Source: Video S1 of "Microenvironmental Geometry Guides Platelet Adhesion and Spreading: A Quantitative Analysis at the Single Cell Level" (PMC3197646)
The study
The authors stamp micro- and nanoscale patterns of collagen or fibrinogen onto glass coverslips, block the remaining glass with bovine serum albumin (BSA), add platelets isolated from the blood of healthy adults, and film how individual platelets behave on and near the patterns.

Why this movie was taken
It belongs to the live-imaging part of the work, using stripes of different widths. Green is collagen-FITC, marking the stamped stripes, which run diagonally and differ in width. Red is CellMask, a constitutive fluorescent membrane dye used to label the platelets. Black areas are BSA-blocked glass without stamped protein. It is a single-panel fluorescence time-lapse; the methods describe confocal microscopy. The opening frame carries a text label and arrows pointing to the collagen stripes. Scale bar 20 µm. Frame interval and total duration are not stated, no clock is visible in the frames supplied, and many frames in the file are repeats. No drug treatment is mentioned.

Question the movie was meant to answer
What do individual platelets do, in position and shape over time, when they arrive on or near collagen stripes of different widths?

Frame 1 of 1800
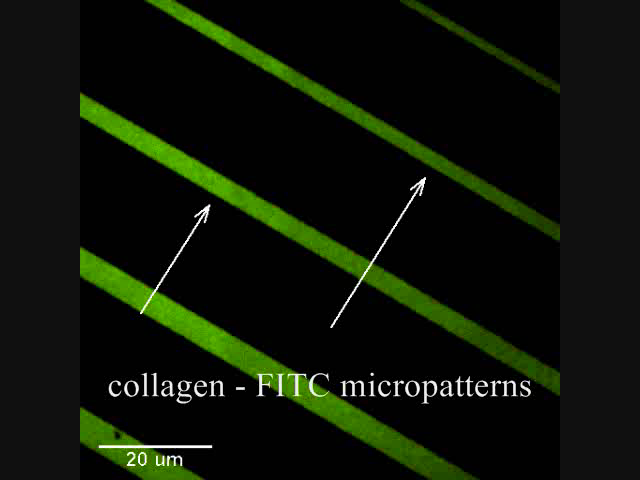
Platelets are anucleate cell fragments that patrol blood as discs 2 to 3 µm across and respond to exposed collagen, the cue for a breached vessel wall. In other work, integrin α2β1 and the receptor GPVI bind collagen. GPVI signalling then raises calcium, activates further integrins, including the fibrinogen receptor αIIbβ3, and drives actin assembly, so the disc puts out filopodia and lamellipodia and flattens to several micrometres or more. Granule release of ADP and other agonists can reinforce this.

Here collagen is confined to stripes separated by BSA-blocked glass, which should offer platelets few ligands. By the scale bar, the stripes step up in width from roughly 1.5 to 5 µm, from narrower than a resting platelet to wider than one, with gaps of nearly 20 µm that a single platelet is unlikely to bridge. The design therefore asks whether a platelet needs collagen to attach, and whether its spreading stops at the collagen edge or continues over the blocked surface.

This view establishes only where the ligand is: the collagen-FITC stripes are continuous and sharply bounded. No membrane-dye signal is present anywhere, not even dim background, and the label names collagen alone, so the CellMask channel is probably not displayed and platelets could already be on the glass unseen. The fainter collagen signal toward one side could reflect uneven illumination, so it need not mean less ligand.

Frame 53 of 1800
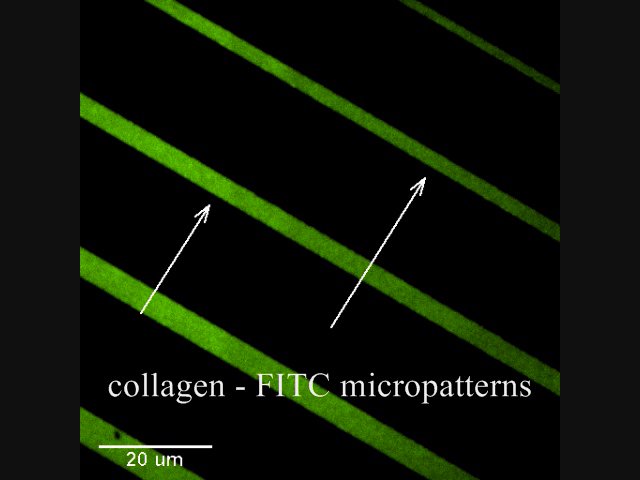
The ligand pattern is unchanged and the platelets still cannot be judged. The collagen-FITC stripes keep the same positions, widths and edges, as expected if this is one held title image, so no experimental time has visibly passed. The slightly finer grain of the collagen signal is a video-compression effect, not ligand rearranging.

The clean dark gaps are not evidence that platelets are absent. Only collagen is labelled on screen, and a CellMask channel would normally show at least some dim cells above the glass in a platelet suspension. Platelets may therefore be settling, or already held, without appearing here. What this view does give is the map of ligand against which later attachment and spreading can be compared, provided the stage stays put.

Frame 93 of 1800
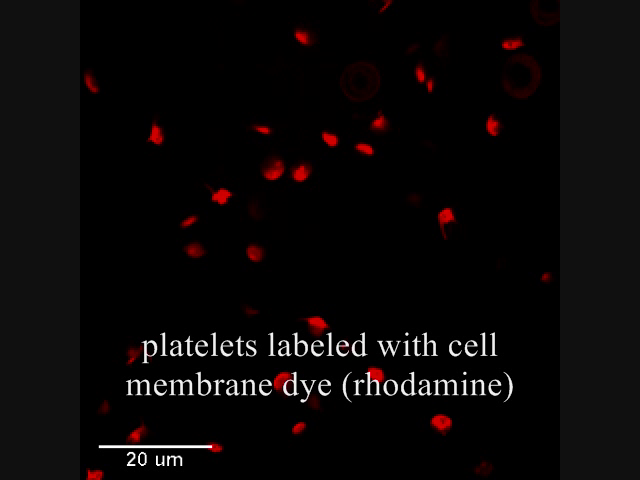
Platelets are present, many of them near the surface but not yet sorted by the collagen pattern. The display has switched from collagen-FITC to CellMask, so their sudden appearance is not a burst of adhesion.

Most platelets are compact, about 2 to 4 µm across. Narrow ellipses beside rounder profiles fit discs seen at different tilts, as expected while platelets settle and before they flatten. A few are further along: one is lobed with a fine projection and another trails a thin process, probably actin-filled filopodia marking early activation, by surface contact or by isolation itself. Dim, blurred cells probably lie above the focal plane.

The platelets do not form diagonal rows matching the stripes. If this is the same field, many lie over blocked glass, but being above it does not mean being attached to it.

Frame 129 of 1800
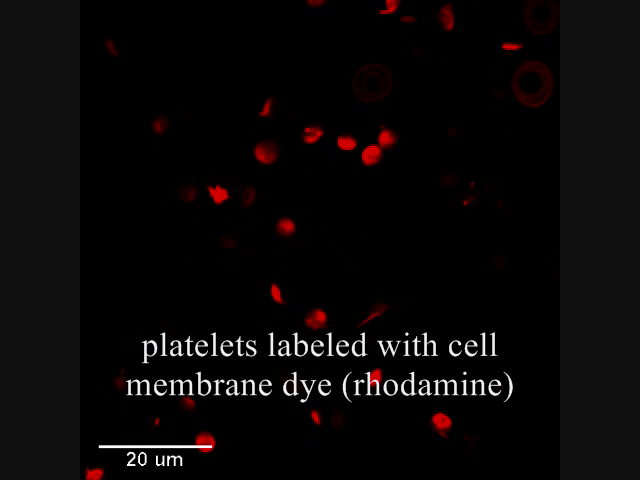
The platelets are separating into a few that have attached and many that are still diffusing above the glass. The free discs jitter in different directions and switch between narrow edge-on and round face-on profiles, fading as they leave the focal plane; one round platelet near the field centre wanders about 7 µm. This fits Brownian tumbling better than flow or crawling, so rounding up here is not spreading.

By contrast, the lobed platelet and a few others toward the bottom of the field hold position throughout. So does a smooth edge-on disc at upper right, which rocks but stays within about a micrometre, so a platelet can be tethered before it changes shape. The lobed one loses its long thin projection while its outline becomes more jagged, probably as actin remodels its edge around integrin-based contacts. Without the collagen channel, I cannot say whether these anchored cells lie on stripes.

A thin process does not reliably mark early attachment: the trailing platelet soon leaves focus, and another upper-field platelet extends a long process, then fades from its place. Such cells may be activated in suspension or only loosely tethered.

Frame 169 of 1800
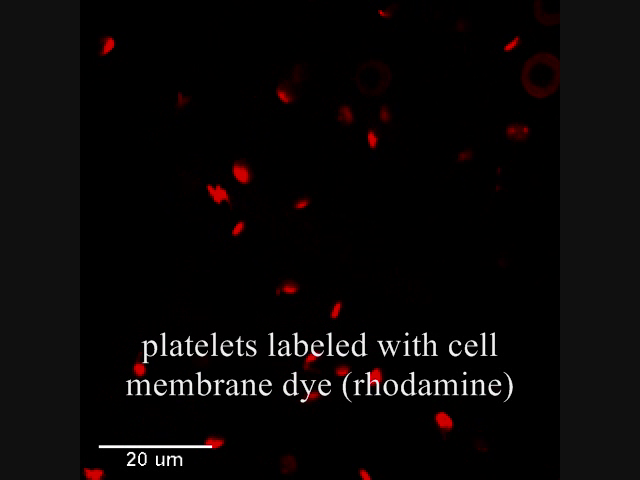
Attachment remains rare and the platelets are still not sticking to one another. The lobed platelet stays anchored as its neighbours tumble within a few micrometres of it, turning edge-on and face-on and fading in and out of focus, yet none joins it. Two others further up the field nearly touch, then part. So αIIbβ3-fibrinogen bridging is probably weak here, either because most platelets are still resting or because little soluble fibrinogen remains after isolation.

The lobed platelet's edge becomes more deeply notched, with a faint process on one side, but its span stays near 4 µm: it is remodelling its edge without clearly spreading. The platelet at lower right also holds its place while its outline changes and tilts, perhaps pivoting on a small contact.

The faint rings, about 7 µm across and drifting slightly, are probably residual red cells carrying the membrane dye, although out-of-focus objects could look similar. Collagen is still not displayed, so anchoring cannot be matched to stripes.

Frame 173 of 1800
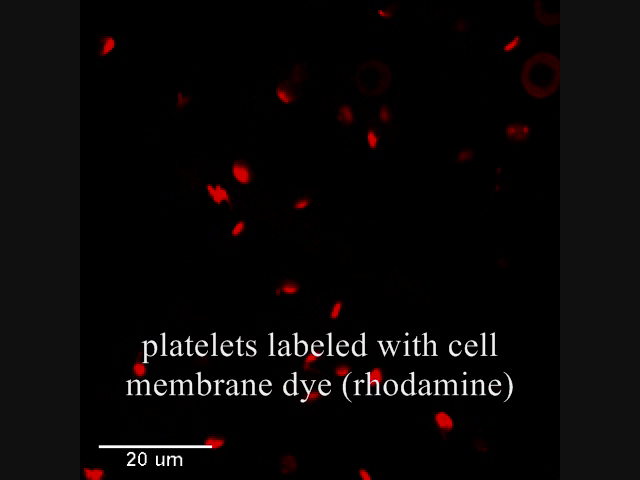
The platelets did not visibly change: every cell keeps its position, tilt and brightness, including the free discs that had been tumbling and drifting in and out of focus. Because Brownian motion cannot stop in all of them at once, this is almost certainly the same image repeated, with no experimental time elapsed. The shared stillness is therefore not evidence that more platelets have attached. Adhesion can only be judged where some cells hold position while their free neighbours move.

By that test the lobed platelet remains the clearest attached cell. Its lobes also kept a similar arrangement from one image to the next while its neighbours tumbled, so the notches are more likely a real, slowly remodelling edge than a blur from the cell wobbling during the scan.

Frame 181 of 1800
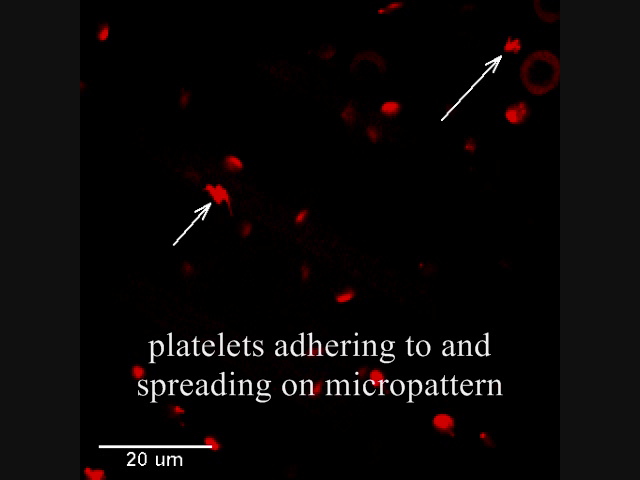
A platelet that had been held edge-on now turns irregular, while the lobed one strengthens its case for true adhesion. The upper-right platelet has stayed beside the ring-shaped cell from the start as a smooth, rocking edge-on disc; within a few images it becomes jagged without leaving its place. Tethering therefore came first and shape change followed, as expected if receptors have caught something and actin is pushing out the edge, although turning face-on also contributes to the wider outline.

The lobed platelet's process sharpens and lengthens to roughly 3 µm over successive images, so it is a real protrusion, probably a filopodium. Its body has widened little, so this looks like early spreading at most.

A faint, speckled diagonal band now runs past the lobed platelet, with hints of parallel ones. These may be the collagen stripes, seen through adsorbed dye or FITC bleed-through. If so, this cell sits at the edge of a stripe, with much of its body still over blocked glass. The arrows mark the authors' judgement of adhesion. Nearby discs keep tumbling, so proximity alone does not produce capture.

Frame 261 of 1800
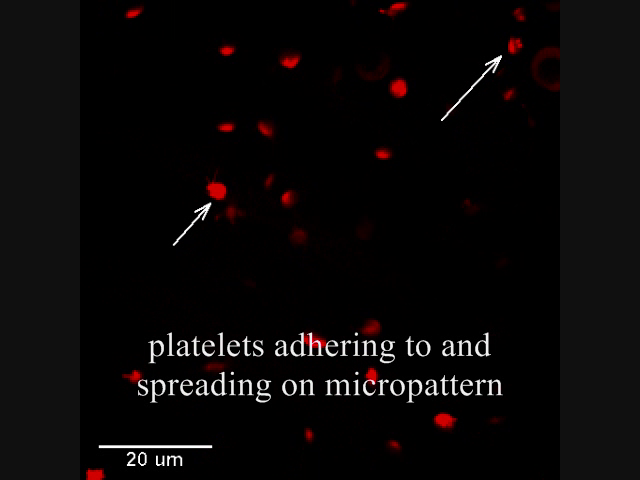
The anchored platelet is moving from a lobed to a filled-in shape and re-aiming its probes. Its notches disappear and its long process is lost early in the interval, leaving a compact body about 3 to 3.5 µm across that keeps its place. Actin-driven lamellipodia probably filled the gaps between lobes, although the cell may also have contracted or settled flatter into focus. Its overall span has not grown, so full spreading has not begun.

Fine processes then appear on the opposite side, first sideways and then as two thin ones directed away from the old process. They are probably filopodia being replaced, so the earlier 3 µm process was a transient probe, not a lasting extension. The faint diagonal band, strongest early in the interval, places the body across one edge of the probable collagen stripe, and the new pair points over the stripe, consistent with probes lasting where they find ligand. The band's fading afterwards is probably a small change of focus.

The upper-right platelet stays jagged and in place without enlarging, while the ring-shaped cell beside it shifts slightly. The lower-right platelet holds position while tilting, consistent with a small adhesive contact. Free discs still pass the anchored cell without joining it.

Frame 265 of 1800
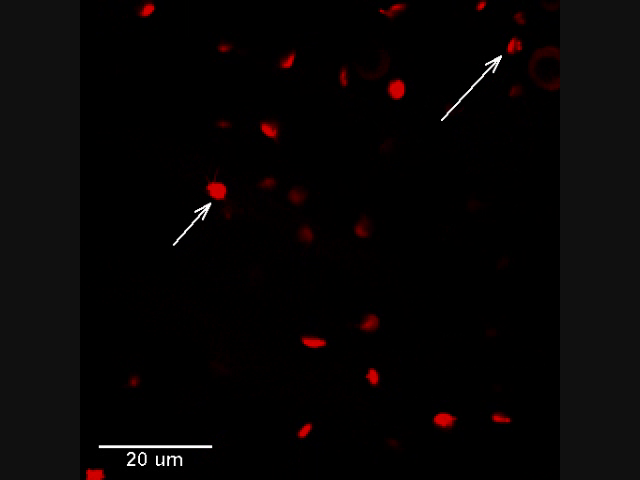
The anchored platelet is holding its new shape while its neighbours keep diffusing, so this is real elapsed time and not a repeated image. Its compact body, about 3 to 3.5 µm across, and its two thin processes stay in place, while nearby free discs shift by up to about 2 µm, tilt, or fade from focus. The processes keeping the same bases and directions fits actin-bundled filopodia, perhaps held at their tips by ligand, though this single short step cannot show tip attachment. The body has not widened, so spreading has yet to begin.

The upper-right platelet also stays put, its body now split by a dark cleft; it is probably still remodelling its edge or tilting, without enlarging. The lower-right platelet holds its place too. Elsewhere, discs that brighten are entering the focal plane, and those at the lower centre were partly covered by the caption, so neither group counts as new adhesion.

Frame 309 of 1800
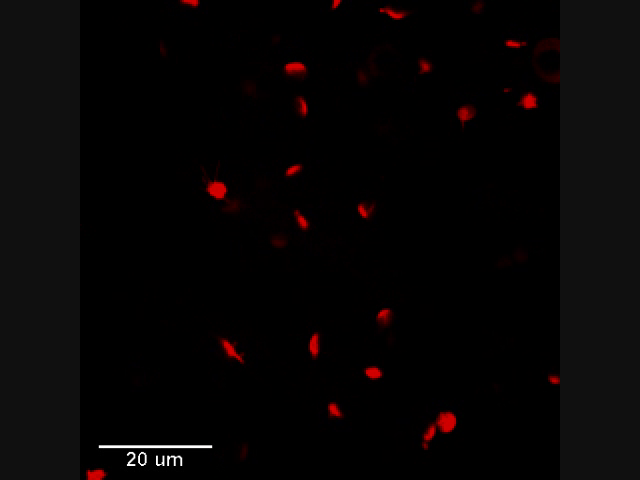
The anchored platelet is putting its actin into filopodia rather than spreading. Its two main processes persist and lengthen from about 2 to nearly 4 µm, with a shorter spike visible beside them for a while. The weak diagonal band places the rounder body, still about 3.5 µm wide, astride one edge of the probable stripe, with about half of it over blocked glass. The lasting processes reach across the stripe, so they are probably gripping ligand that most of the body has yet to reach.

Two more platelets are probably being captured near the upper right. One emerges from a dim, out-of-focus profile, holds its place and becomes spiky. Its neighbour also stops wandering and keeps a short process, the expected order if contact triggers activation.

The upper-right platelet noted earlier turns edge-on without leaving its spot, so its jagged outline overstated its adhesion; a small, flexible tether fits better. Two smooth discs at the lower centre likewise pivot in place, suggesting that tethering can precede shape change. The lower-right platelet's rounder profile could be tilting alone, and the cell now touching it is not yet evidence of aggregation.

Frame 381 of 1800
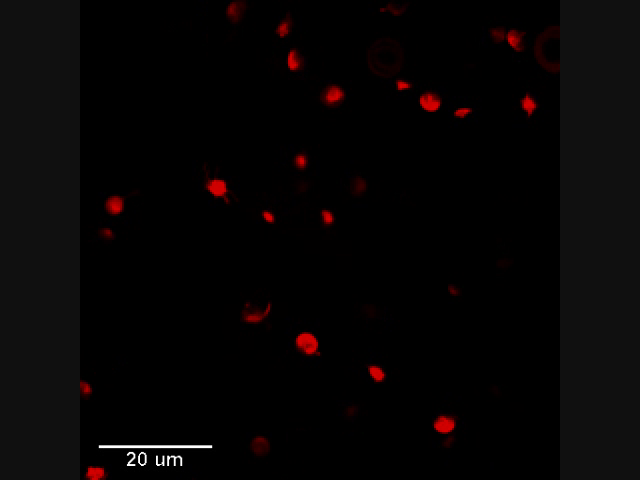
The anchored platelets are still at the filopodial stage, and several others seem held by contacts too small to stop them pivoting. The main anchored cell keeps its body near 3.5 µm, but its processes shift: the first pair dims and a new one appears on the opposite side and lasts. Actin is probably being redeployed to probe in several directions before any lamellipodium widens the body.

Near the upper right, the spiky platelet holds its place and becomes more angular, strengthening the case for capture. Its neighbour also stays, yet flips and loses its process, which suggests a loose tether.

At the lower centre, one pivoting disc turns broad and stays so, about 4 µm across with a small edge projection. It may be settling flat onto the surface, but tilt alone could explain the gain in width.

The cell touching the lower-right platelet fades from its side while that platelet stays, so their contact was not stable aggregation. Elsewhere, free discs keep tumbling in and out of focus.

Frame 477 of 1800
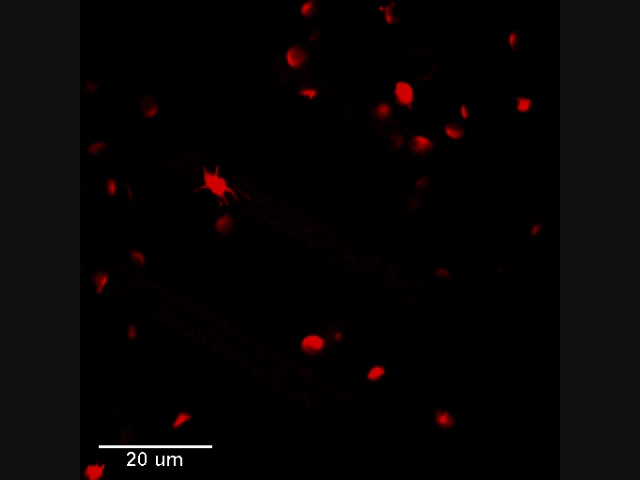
The anchored platelet has changed from a rounded body with a few probing processes into a star-shaped, surface-bound cell, its clearest step into contact-driven activation. Filopodia multiply early, then remain for several images while their tips shift. Its body lengthens to about 5 µm without a broad sheet filling between the spikes, suggesting that bundled actin still dominates over lamellipodial spreading.

The faint speckled band beside the cell, with another parallel to it, now persists and strongly suggests collagen stripes. The body is moving onto this band: relative to the band it has shifted inward since the first images, and about two thirds of it now lies over it, with filopodia reaching both across the stripe and out over blocked glass. Filopodia anchored on ligand are probably pulling the body over the border.

The broad disc at lower centre still pivots and appears to lie between the bands, so its persistence fits weak tethering and weakens the settling-flat reading. The upper-right platelet puts out ragged lobes for about half a minute as a passing platelet presses against it, then parts from it and ends compact and edge-on: contact did not become aggregation, and its lobes did not last. Passing discs do not join the star-shaped cell.

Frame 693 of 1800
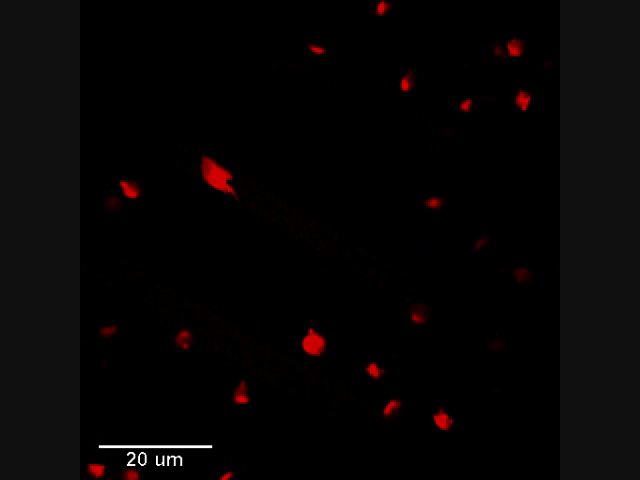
The star-shaped platelet has moved from probing to spreading and has drawn itself onto the collagen, turning into a leaf-shaped cell. Filopodia along its flanks disappear first. The space at its upper end then fills with a tapered sheet, while the comb of processes at the opposite end reduces to one short tail. Its body now reaches about 8 µm long but only about 4 µm wide. Branched, Arp2/3-driven actin probably fills in between filopodia anchored on ligand, while unanchored ones retract. The sheet dims midway as the collagen-like band fades too, so that dip is probably a focus shift, not retraction.

Growth is one-sided. The cell loses ground over blocked glass while the sheet advances over the faint band, so its centre moves about 1 µm further toward the middle of the stripe and some 85% of the body now lies over it. In other work, platelets meeting a border between low and high fibrinogen density move to the richer side, using Arp2/3-dependent lamellipodia (PMC7666582); the same logic could apply here.

The lower-centre disc between the bands now stays face-on, about 4 µm across, with one small persistent knob, reviving the settling-flat reading I had weakened. Yet it does not spread, as expected if collagen signalling is lacking there. Other held platelets remain compact, and passing discs still do not join.

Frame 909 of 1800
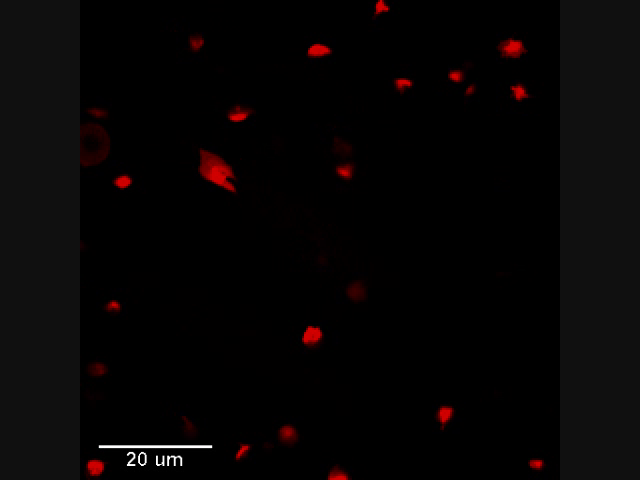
The leaf-shaped platelet is consolidating its spread form, with a thin sheet around a thicker centre. Its broad end fills out and its width grows from about 4 to nearly 5 µm, but its length, tail included, stays near 10 µm and the notch beside the tail persists. Late in the interval the sheet dims while the centre stays bright. The band fades too, so the focus has probably risen, exposing a thin lamella and a central mound where granules gather in other spread platelets.

Away from the bands, attachment proves reversible. A small platelet to the right of the lower-centre disc, held on one spot for more than ten minutes, shows a brief projection, then leaves the focal plane, drifts off and is gone. The lower-right platelet extends and swaps a thin process 3 to 4 µm long, yet stays about 3 µm across. The lower-centre disc loses its smooth outline, forms short projections, then shrinks from about 4 to 3.5 µm. These cells can activate and contract without a ligand-backed sheet, which weakens my settling-flat reading.

The two held platelets at upper right end the interval star-shaped, the upper one extending to about 5 µm between its tips. It has also shifted slightly against the drift shared by other held cells, perhaps drawn by ligand it can reach.

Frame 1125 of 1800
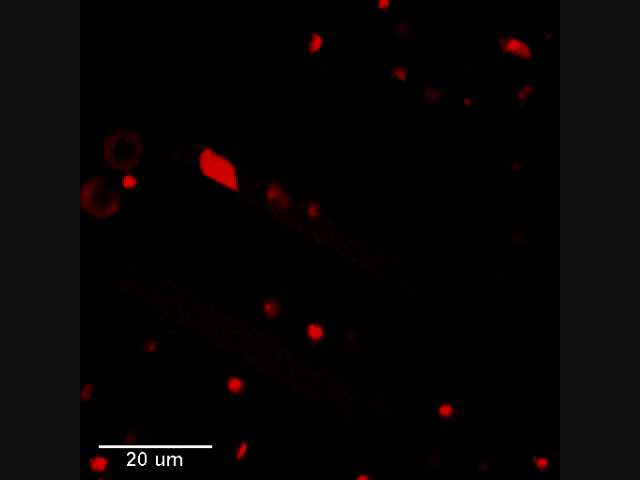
The spread platelet has filled in its form and now appears moulded by the collagen stripe. The notch beside its tail closes about midway through the interval, probably as branched actin pushes a sheet between two anchored protrusions. The outline then stays nearly constant, with length still about 10 µm, so spreading has almost stopped.

The cell is now a parallelogram whose two long edges run parallel to the collagen-like band, about 4 µm apart, close to the band's width. My earlier "oblique" growth axis was mainly this shape's diagonal. Adhesions probably stop at the ligand border, leaving the lamella little support beyond it.

The larger star-shaped platelet at upper right extends a sheet to about 6 µm, roughly parallel to the bands, perhaps on another stripe not visible here. Its neighbour stays narrow, with faint processes. Between bands, the lower-centre platelet remains compact at about 3 µm, supporting activation without spreading off collagen. Dim discs newly over the band may simply be passing.

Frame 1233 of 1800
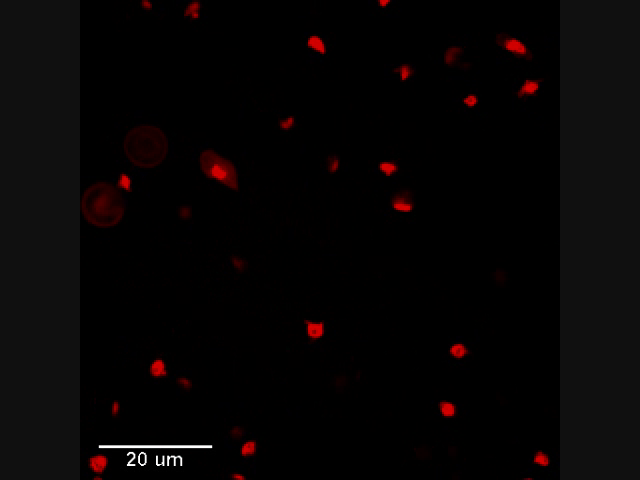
The spread platelet has reached a stable form: its parallelogram outline stays near 10 µm long with its long edges still along the collagen-like band, so adhesion and cortical tension are probably balanced at the ligand border. Its sheet dims twice around a bright centre, recovering fully in between, and the band fades in step. This is focus moving up, not retraction, and it shows a thin lamella around a thicker mound, where granules and organelles gather in other spread platelets. The larger upper-right platelet shows the same architecture at about 6 µm.

Between the bands, the lower-centre platelet grows a corner spike midway and ends angular, yet stays fixed at about 3 µm. It can make protrusions but not a lamella, so activation alone has not led to spreading there. Its dark centre at the higher focus probably reflects a section through a still-thick body outlined by membrane dye.

The dim discs over the band soon leave, and another hovers beside the spread cell without joining: they were passing, and aggregation remains absent.

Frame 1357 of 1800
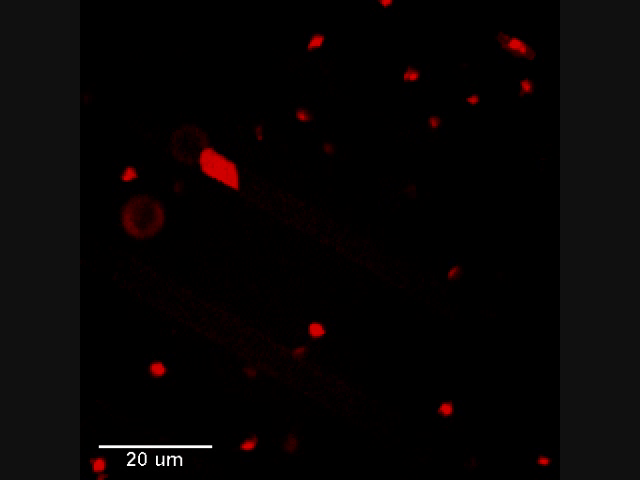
The spread platelet is holding a finished shape, with active shape change now largely confined to weaker-held cells. It stays near 10 µm long, with its long edges along the collagen-like band. Its sheet brightens as the band reappears, so focus has returned toward the glass and the cell has not thickened or spread again.

This lower focus is informative for the lower-centre platelet. It loses its corner spike, rounds up at about 3 µm and shows no hidden lamella near the glass, although a parallel band lies only a few micrometres away. Without reachable ligand, its protrusions are probably retracted rather than stabilised. The spiky neighbour of the larger upper-right platelet also becomes compact and stays so, suggesting its filopodia lacked lasting anchorage, though tilt could contribute.

Both ring-shaped cells drift about 7 to 8 µm the same way, while the spread platelet does not move. One now shows a pale centre, strengthening the red-cell reading. A disc brushes past the spread cell without sticking.

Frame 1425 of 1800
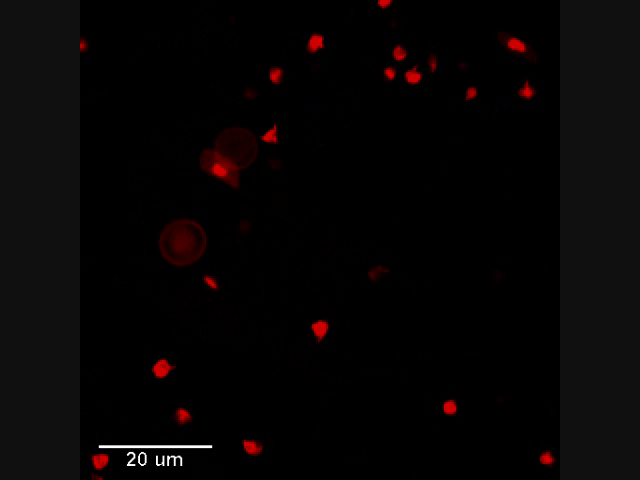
The spread platelet is holding its finished form while attachment on the blocked glass turns over. Its 10 µm outline and edges along the collagen-like band persist; the late dimming around a bright centre comes with loss of the band, so focus has risen again and the sheet has not retracted.

About 11 µm away, a dim platelet sharpens, stops wandering and holds its place, extending a spike and ending triangular. This probably marks contact followed by actin protrusion, but it sits roughly 10 µm off the visible band's axis, so capture may be on blocked glass or an unseen narrow stripe. On the other side of the spread cell, a small platelet that had held its place between the bands for over ten minutes disappears, while other held cells remain visible at the new focus. It has probably let go, so adhesion off the bands can last and still be lost.

The lower-centre platelet regains a small spike without spreading, and the larger upper-right platelet's compact neighbour becomes spiky again, so earlier rounding was not permanent quiescence.

Several discs gather around a held platelet at upper right in the last images, with gaps between them, so this is not yet aggregation. The ring-shaped cells drift about 8 µm, one passing over the spread platelet's edge without dislodging it. The other shows a rim and a central spot at this focus, consistent with a biconcave red cell.

